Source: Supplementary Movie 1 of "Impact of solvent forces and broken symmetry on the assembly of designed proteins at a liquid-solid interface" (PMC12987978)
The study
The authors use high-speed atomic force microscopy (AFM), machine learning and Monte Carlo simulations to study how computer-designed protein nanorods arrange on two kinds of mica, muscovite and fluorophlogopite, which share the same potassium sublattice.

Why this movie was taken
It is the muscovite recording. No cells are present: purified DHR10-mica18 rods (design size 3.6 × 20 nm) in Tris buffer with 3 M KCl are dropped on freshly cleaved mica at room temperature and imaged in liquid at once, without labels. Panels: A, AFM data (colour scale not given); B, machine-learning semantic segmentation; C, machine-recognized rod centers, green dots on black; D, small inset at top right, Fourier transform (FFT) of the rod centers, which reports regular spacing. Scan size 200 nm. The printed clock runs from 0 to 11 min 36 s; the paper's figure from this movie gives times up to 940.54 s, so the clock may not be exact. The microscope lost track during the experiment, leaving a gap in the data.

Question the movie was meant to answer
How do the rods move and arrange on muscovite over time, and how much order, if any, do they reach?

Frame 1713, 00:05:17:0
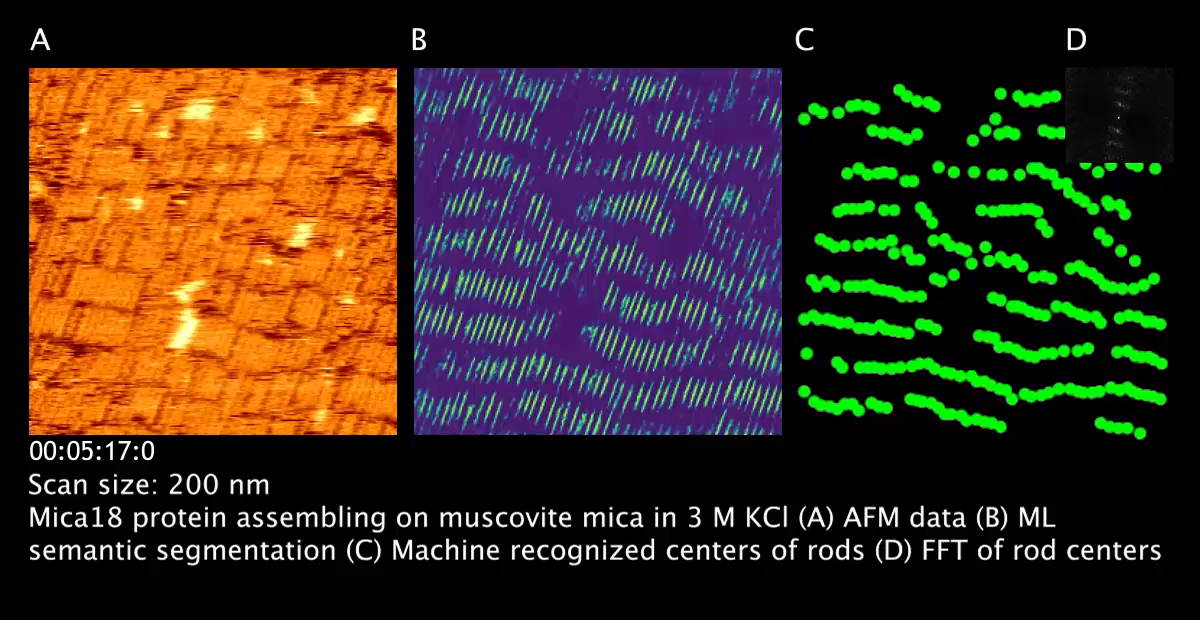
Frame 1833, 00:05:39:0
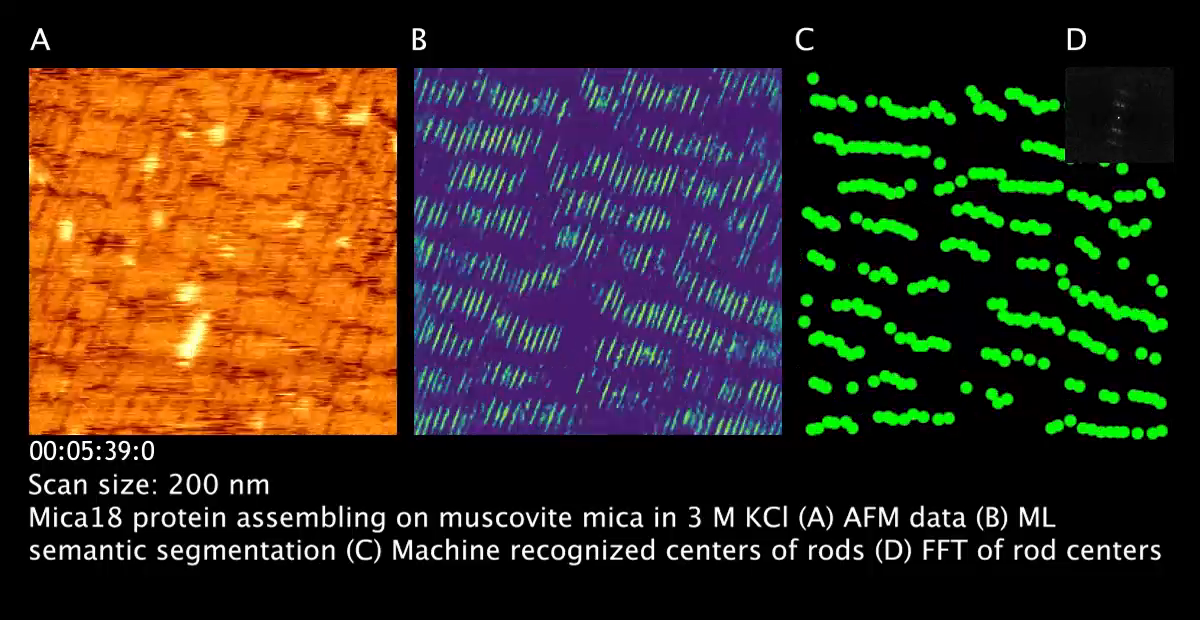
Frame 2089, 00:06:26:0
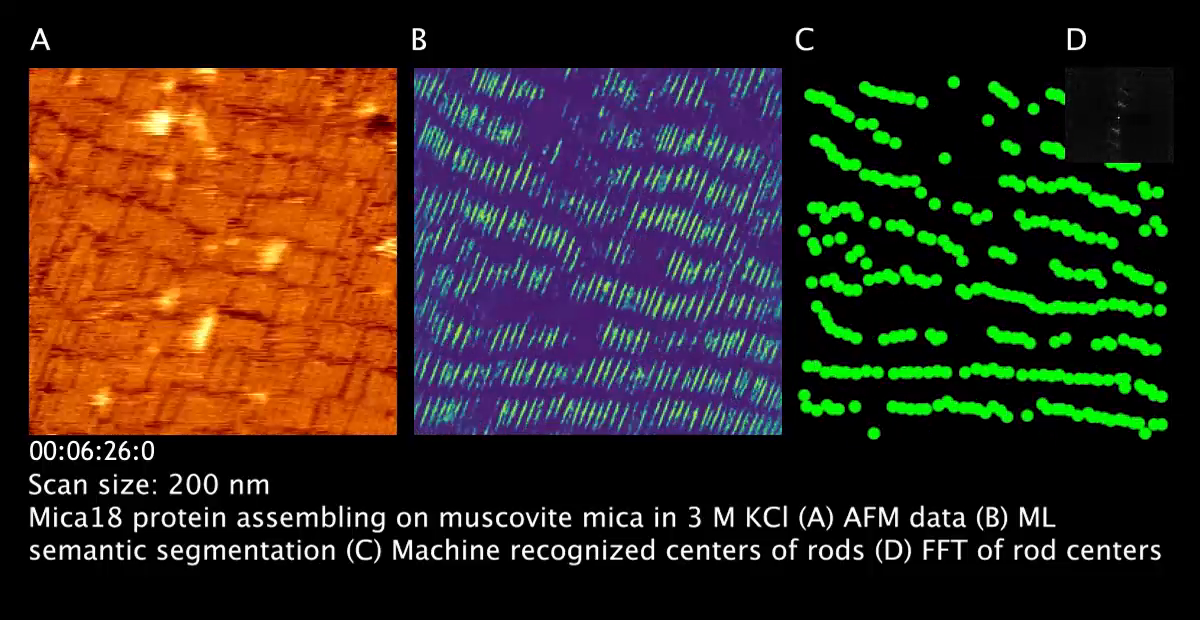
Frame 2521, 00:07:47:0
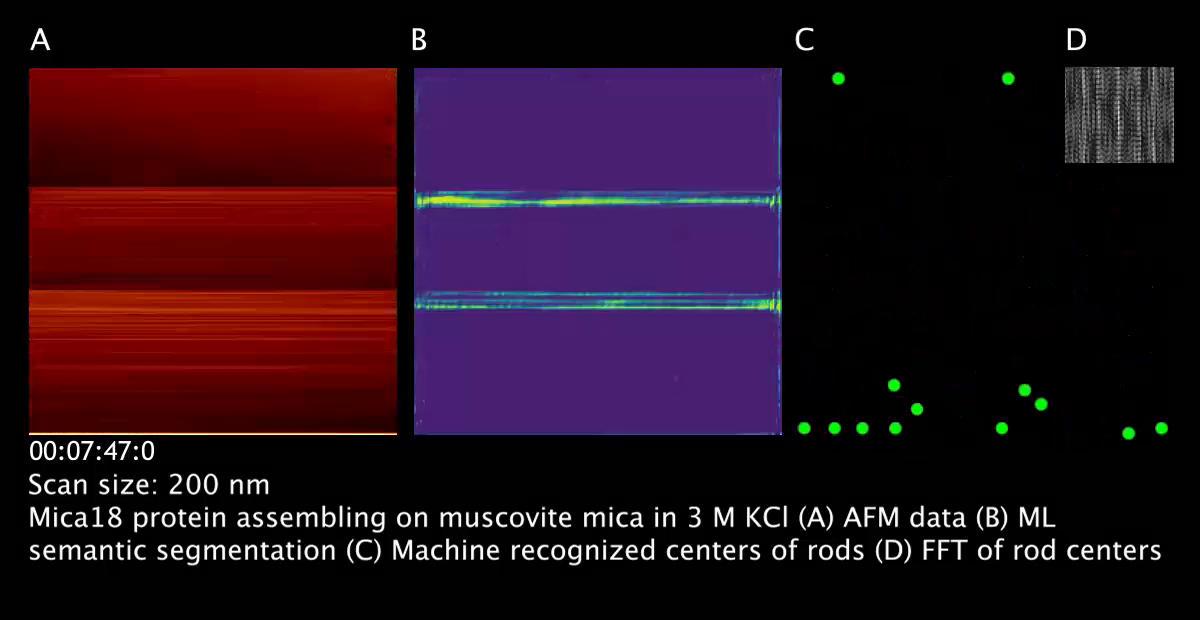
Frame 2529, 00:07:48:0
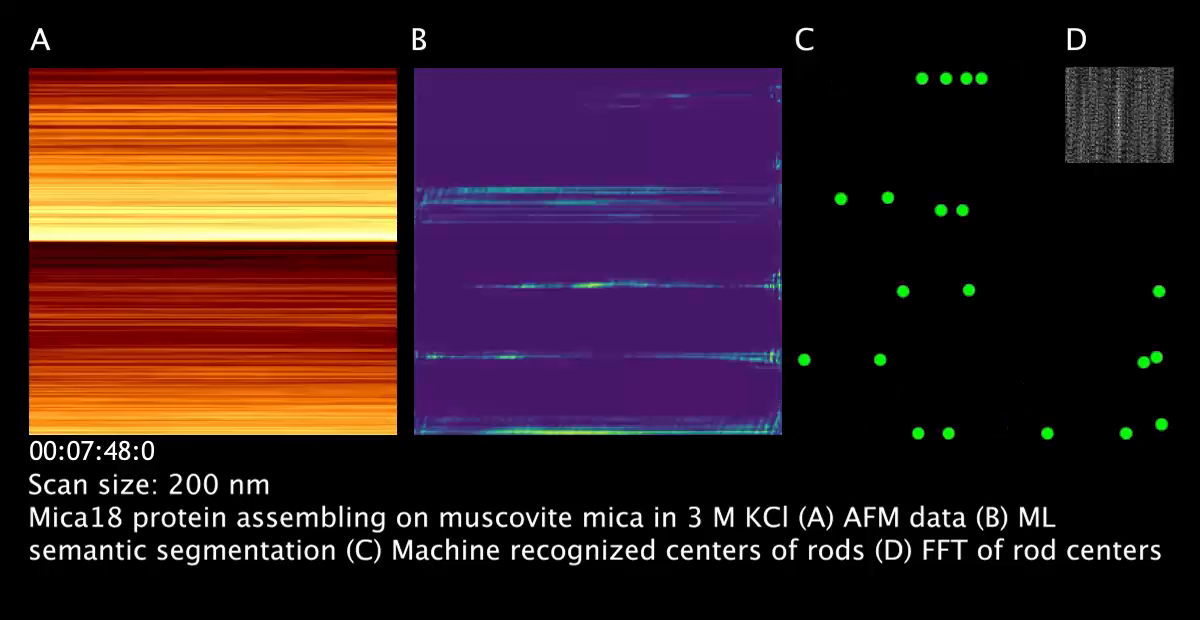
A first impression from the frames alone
Layers bend and step while rods keep one direction, so bending occurs by lengthwise slip. Seen: rows curve, slope and descend as staircases, including gentle arches in lower rows right of the central strip late on, yet rods inside them retain the common lean. Established: in an ordinary free smectic with rods normal to the layers, bending layers turns the rods too. Inference: the crystal fixes rod direction, so layer shape is decoupled from it and changes only by neighbours sliding along the rod axis. That gives a smectic in an external direction field, with unusual elasticity and probably cheap layer undulations that could explain the sideways-smeared FFT spots.

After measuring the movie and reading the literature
Protein rows bend while rods stay parallel
In one movie of designed protein rods on muscovite mica, the rows slope and arch by many degrees but the rods keep one direction, so sloping rows are made of rods set slightly further along their axis than their neighbours.

The evidence is one muscovite movie and one field. Drift was not corrected, the segmentation network was not re-run, no simulation was made, and single rods were not followed. What follows is about arrangement, not about how it came about.

The rods form rows about 21.5 nm apart that are not straight. Across 247 frames, local row slope averages 8 degrees down to the right with a spread near 6 degrees, and it persists between frames. In a free smectic the rods would turn with the rows. Here they do so weakly or not at all: the regression of rod angle on row slope is 0.003 in the segmentation, -0.011 in raw height data, and 0.013 per rod over 12,811 detections. The per-rod value is small but above zero. On synthetic rods the field pipeline recovers full, half and quarter coupling.

The raw test matters because the network's lean jumps between 18 and 21 degrees with brightness while raw lean stays put. The raw test is blunt: it recovered an injected rotation well at three of five places and not at all at one. It excludes rods following the rows, but not couplings below about 0.2-0.25. Scanner bow is unlikely, because slope differs between rows at the same horizontal position.

Parallel rods in a sloping row must be offset lengthwise. Late offsets form one broad peak with slightly heavy tails; 2.4% of pairs lie more than 5 nm from the mean. Variance rises roughly linearly to 25 nm and then flattens. Whether rods slid or re-adsorbed is unknown, and unusual elasticity or cheap undulations are unsupported either way.

The source paper holds most of this. It says virtually all rods share one direction, plots arched rows, and simulates rods restricted to three directions whose layers are wavy. I found no measurement of row slope or slip in what I read, so the new part is quantification of an expected behaviour.

One lead is less expected. Neighbour slip is negative in five of five muscovite groups, which share one field, and already -0.74 nm in early clusters; f-mica is mixed, six of nine medians negative, with two significant groups of each sign. The late tilt is about 9-16 degrees depending on method. Drift shear, network bias, wider f-mica spacing and a single field all remain as explanations. Several muscovite fields at two scan rotations would settle it.

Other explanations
(a) The segmentation network imposes one lean (about 7% as the whole explanation). For: its lean flips between 17.9 and 21.3 deg with display brightness (mean 209 against 276) while raw lean stays 24.06/24.09; panel B's narrow spread is therefore partly a network product. Against: narrow raw FFT streak and no raw coupling, within that test's limited gain. Network output on f-mica carries three directions, though I do not know that it is the same network.
(b) Scanner bow or drift shears rows and hardly turns near-vertical rods (about 5%). Against: slope at the same x has opposite sign in upper-middle and lower-middle field, and slope SD falls with time; f-mica directions are 59-61 deg apart. Movie 1's own drift was not calibrated.
(c) Rods turn fully with layers, as in a free smectic: rejected by checks. A weak coupling is not rejected: the per-rod value 0.013 excludes zero.
(d) Row slopes are centre-finding noise: rejected by r=0.70 between frames and by raw autocorrelation (7.2 deg raw, 7.9 deg B).
(e) For the signed tilt only: drift shear or an accident of this field, not excluded (about 50%); it would need a constant shear near 0.19.

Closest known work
Nearest, opened: PMC12987978 (source). Same: one rod direction, smectic rows, visibly bent rows in experiment and in fixed-direction simulation. Left as new: only the numbers, i.e. row slope against rod angle, slip distribution, and a possible signed slip. PMC7840983 (opened at passages): 2D colloidal smectics with bent and tilted layers under wall confinement, not a crystal direction field. PMC10721895 (opened at passages): related designed helical repeat proteins, restates lattice-matched assembly on mica; no smectic layers. PMC9933468 (abstract in search only, a lead): charged parallel rods and smectic C phases in simulation. Pyles et al. 2019, Nature: seen only as one page reproduced in the supplement; alignment on muscovite, no layer slip on that page.

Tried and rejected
Slip quantized at the K+ spacing or protein repeat: strongest of seven trial periods 1.11 nm, amplitude 0.014 against about 0.006 chance, not convincing. f-mica as a repeat of layer bending: no layers. Even/odd frames as up/down scans: same lean, -18.2 and -18.3; the two-valued lean in B followed brightness instead. Power-law fit of offset variance: exponent 0.77 with poor errors and a flattening tail, so no elasticity was read from it. Fig. 1f FFT by eye: unusable. First pixel extraction returned nothing and was redone.

